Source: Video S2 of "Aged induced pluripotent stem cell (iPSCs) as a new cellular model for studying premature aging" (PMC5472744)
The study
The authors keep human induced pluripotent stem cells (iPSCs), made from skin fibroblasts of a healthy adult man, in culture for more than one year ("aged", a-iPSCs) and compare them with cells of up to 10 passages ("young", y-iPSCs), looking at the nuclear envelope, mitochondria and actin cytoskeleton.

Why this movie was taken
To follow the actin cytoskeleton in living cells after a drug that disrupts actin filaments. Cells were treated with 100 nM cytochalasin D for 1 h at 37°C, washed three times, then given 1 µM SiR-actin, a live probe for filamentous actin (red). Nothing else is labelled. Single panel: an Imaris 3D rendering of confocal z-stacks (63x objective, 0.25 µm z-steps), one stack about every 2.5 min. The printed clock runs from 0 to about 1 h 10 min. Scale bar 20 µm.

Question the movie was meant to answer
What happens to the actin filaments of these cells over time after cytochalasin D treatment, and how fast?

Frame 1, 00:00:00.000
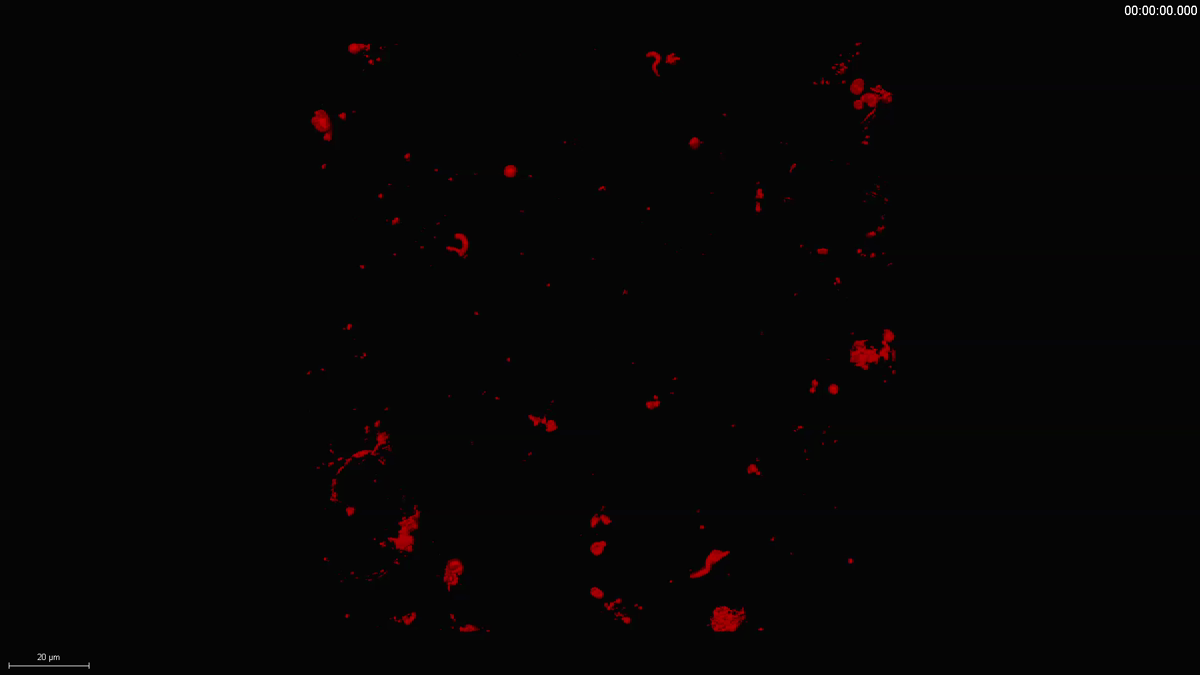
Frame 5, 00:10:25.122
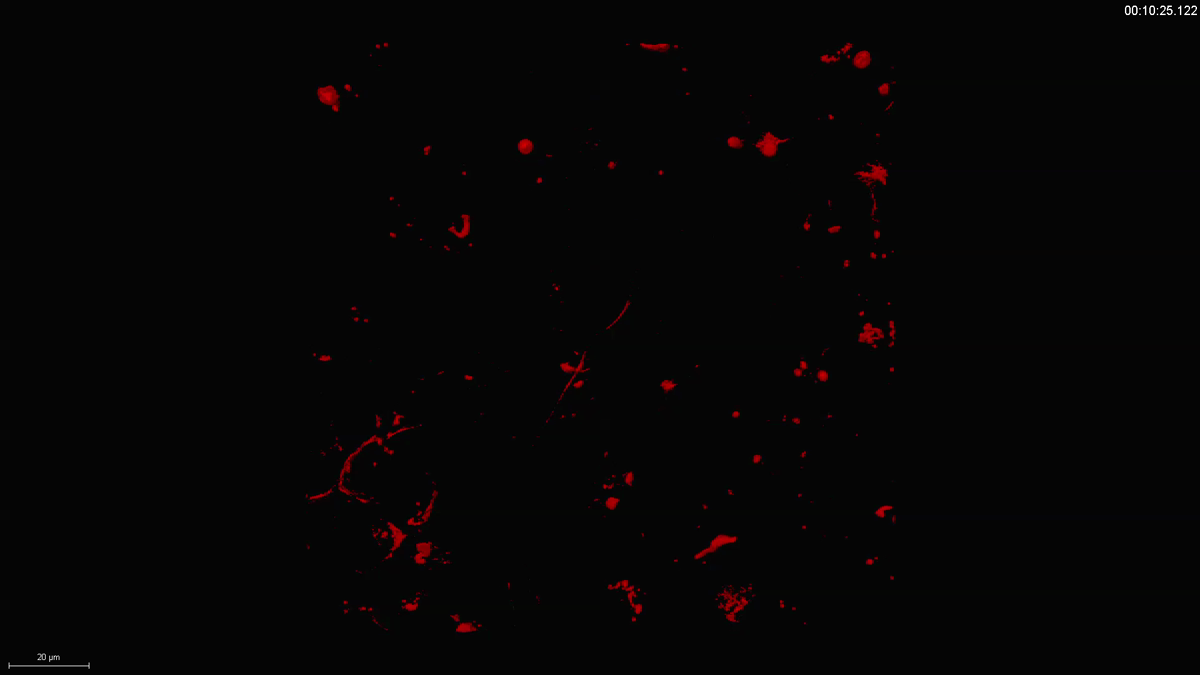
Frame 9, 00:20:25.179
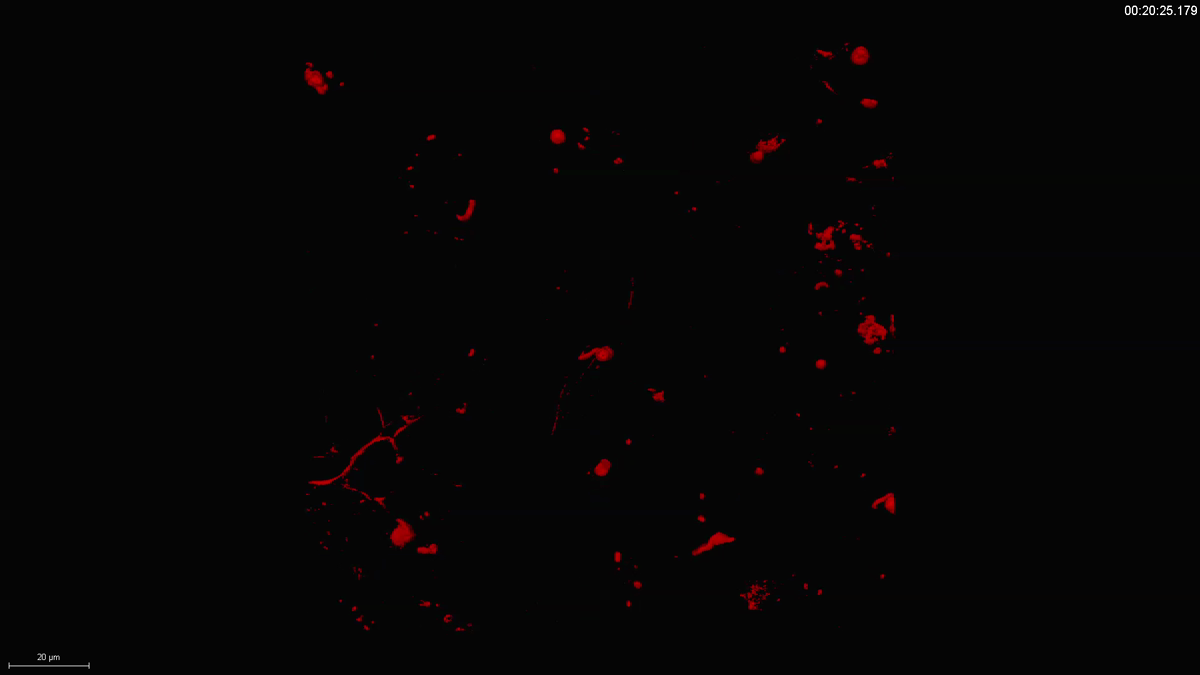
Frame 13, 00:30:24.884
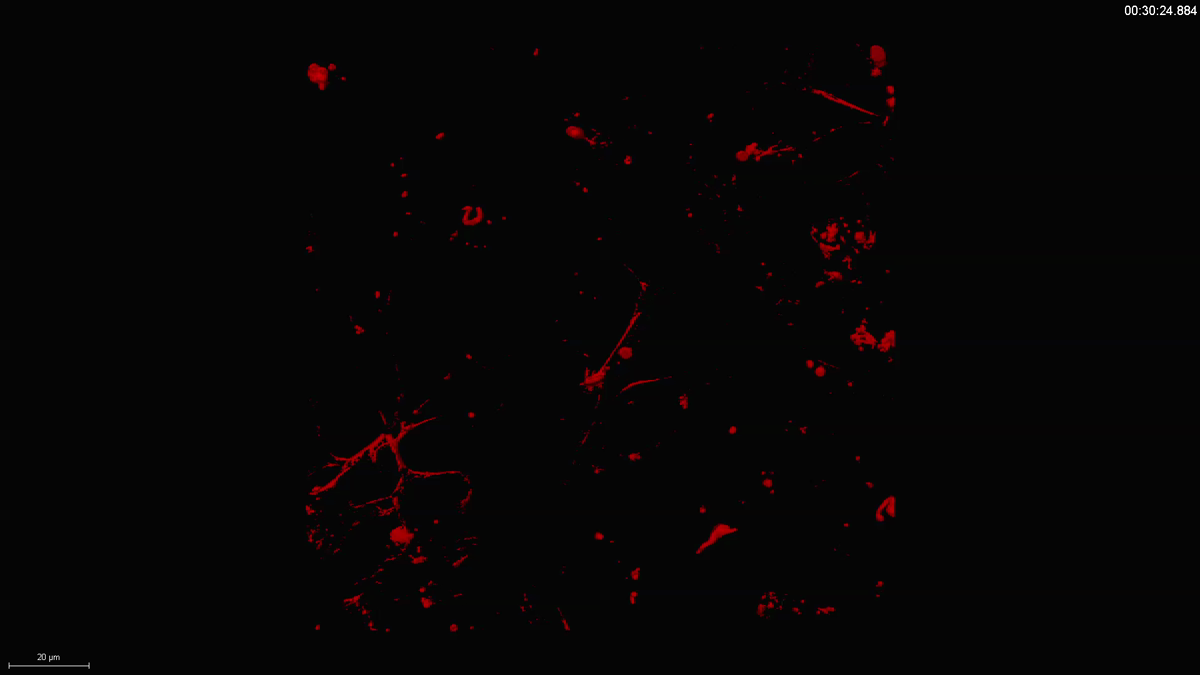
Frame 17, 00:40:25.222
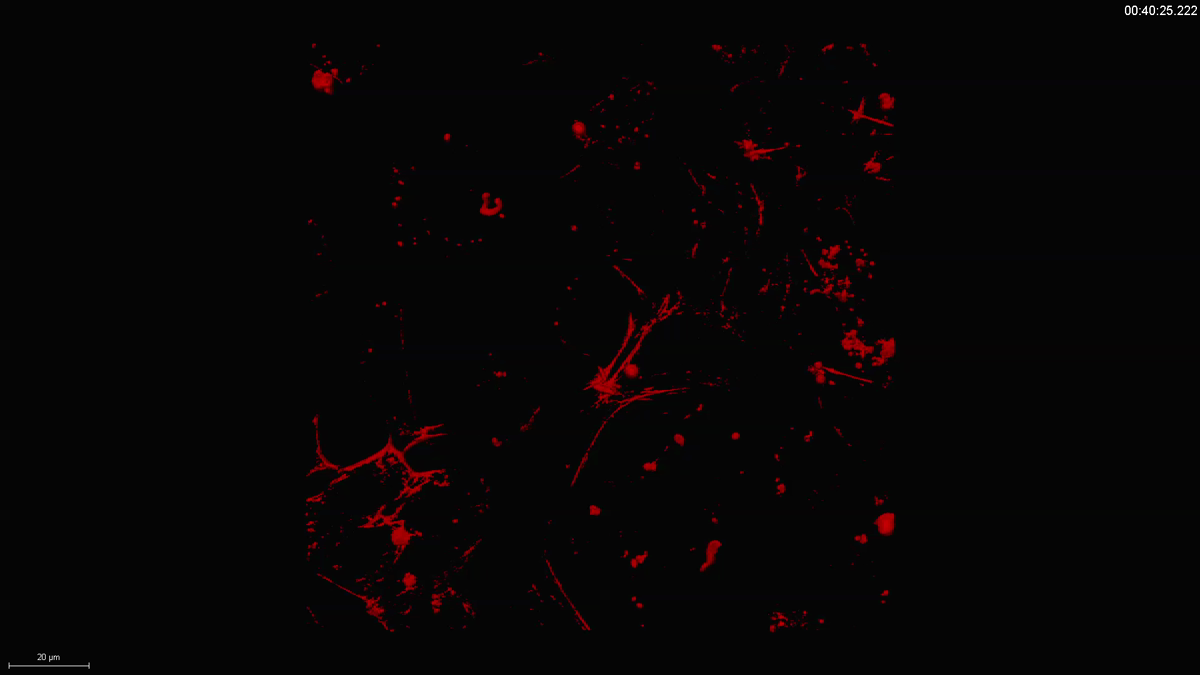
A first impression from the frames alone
Old actin foci travel long distances in a directed way, then slow as fibres return. Seen: the lower-central focus moves toward the top of the field in similar steps from 0 to about 18 min, roughly 15-20 µm by eye, then slows and turns sideways. The hub-side focus and the ring focus also move roughly 15-20 µm, along a diagonal. Over the same time the lower-left mass hardly moves and the tailed body moves only about 5 µm, so a rigid stage shift cannot explain all of it. The notes treat foci as static leftovers. Inference: the foci may ride on cortical flow, on contraction of a torn network, or on moving cells, and slow once new anchored fibres resist the flow. A roughly common drift of about 5 µm probably contributes, and identity between early frames is by eye.

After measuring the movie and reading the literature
A few actin clumps travel 9-16 micrometres
After cytochalasin D was washed off old stem cells, about five of the bright leftover actin clumps crept roughly 9-17 micrometres in fairly straight lines while nearby fibres stayed put, but nothing ties their later slowing to the return of fibres.

When cytochalasin D breaks up a cell's actin, compact actin clumps remain. The reader proposed that these travel far in a directed way, then slow as fibres return. The decisive tests of cause, a membrane marker, depth and inhibitors, cannot be run on this rendered movie.

The travel is real for a few clumps. The whole field slides 5-6 µm in the first 20 min, fastest at the start, and the young-cell movie has a similar decaying slide. With that removed, the lower-left fibre hub moves about 1 µm and the tailed body 2-3 µm. The three named clumps move 15, 16 and 9 µm with persistence of 0.85-0.96. Two more travel: the top-left mass and a small lower clump. An automatic tracker found 6 directed runs in 36 long tracks. Checking strips by eye reduced these to 4 convincing clumps, because one breaks apart and one seems to be counted twice; the hub clump, followed by hand, makes five. Random step directions give 0.8 runs on average, at most 4 in 500 trials. Most clumps do not travel.

The slowing is true only of the chosen clumps. All three named ones have lower net speed after 20 min, and the lower-central one turns sideways, as the reader said. But these were picked as early fast movers. Across tracks covering both periods 4 of 9 slow (p=0.57), and speed is unrelated to local fibre area or time over 408 steps. One clump covers 17 µm at 1 µm/min while fibres regrow. A brake from new fibres is therefore not supported, though nine tracks could hide a modest effect.

What carries the clumps is inferred. Figure 4B, the same field, shows faint cell outlines with several clumps at cell margins, and the hub clump passes a thin fibre that moves much less. That fits moving cell edges, cortex or cells. In frame 15 fibres fade and three round bodies appear once, so labelled bodies can lie off the fibre plane or float by, and surface debris remains possible.

The paper reports only slower fibre return in aged cells, and its supplement adds nothing on clumps. Mobile actin nodes and network regrowth after latrunculin are known, as is clump loss after cytochalasin washout. What is left is a new instance: five clumps, one movie, no usable control.

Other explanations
1. Pure stage drift (under 3%): the fibre hub is nearly still after correction and directions differ: 98, 52, 25 and 123 degrees.

2. Mistaken identity (about 10% per track; about half for the breaking clump): steps about 10 px against competitors about 25 px away, shape kept in strips.

3. Extracellular debris or vesicles carried on cells (about 25%): round bodies seen only in frame 15 while fibres fade show that labelled round bodies can lie off the fibre plane or float by. Not excluded.

4. Torn network contracting, braked by regrown fibres (about 7%): for it, the three named foci slow. Against it, no correlation of speed with local fibre area or time, 5 of 9 tracks not slower, and one focus running at 0.99 µm/min during regrowth.

5. Whole-cell migration (about 30%, overlaps the best explanation): cell outlines are hidden early in the rendering, so it cannot be separated from cortical flow.

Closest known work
Nearest: PMC5070803 (opened at passages): after latrunculin A, mobile actin nodes were tracked in Imaris over 9 min; on washout filaments grow from nodes, asters merge and nodes vanish. Same: drug-made actin foci that move, then a network returns. Differs: drug, cell type, label, intracellular nodes. Left as new: only longer single-clump paths (9-17 µm) after cytochalasin D in iPSCs, in one movie.

PMC4847871 (opened at passages): cytochalasin B patches of about 3 µm that disappear during recovery; fixed cells, no tracking.

PMC2518865 (opened at passages): virus particles move at 2.2 µm/min along filopodia and retraction fibres with actin flow, stopped by cytochalasin D; faster, different cargo.

PMC7693753 (opened at passages): SiR-actin-labelled extracellular vesicles left by retracting cells; supports the debris rival.

PMC10715734 (search opening only): centripetal actin foci in contracting B cells.

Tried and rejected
General slowing with fibre return: flat median step, 4 of 9 tracks slower, no correlation with local fibre area. Pure drift. Common convergence point. My own first count of six independent runs: reduced to 4 convincing foci after viewing strips. My own first wording that clumps start independently: only 1 of 5 starts late. Seeded nearest-object hub track switches between fibre and focus, so that focus was read by hand from drift-corrected crops. Repeat in S1: too few puncta. Literature searches found no direct match; one paper tried by id is not in the open collection.

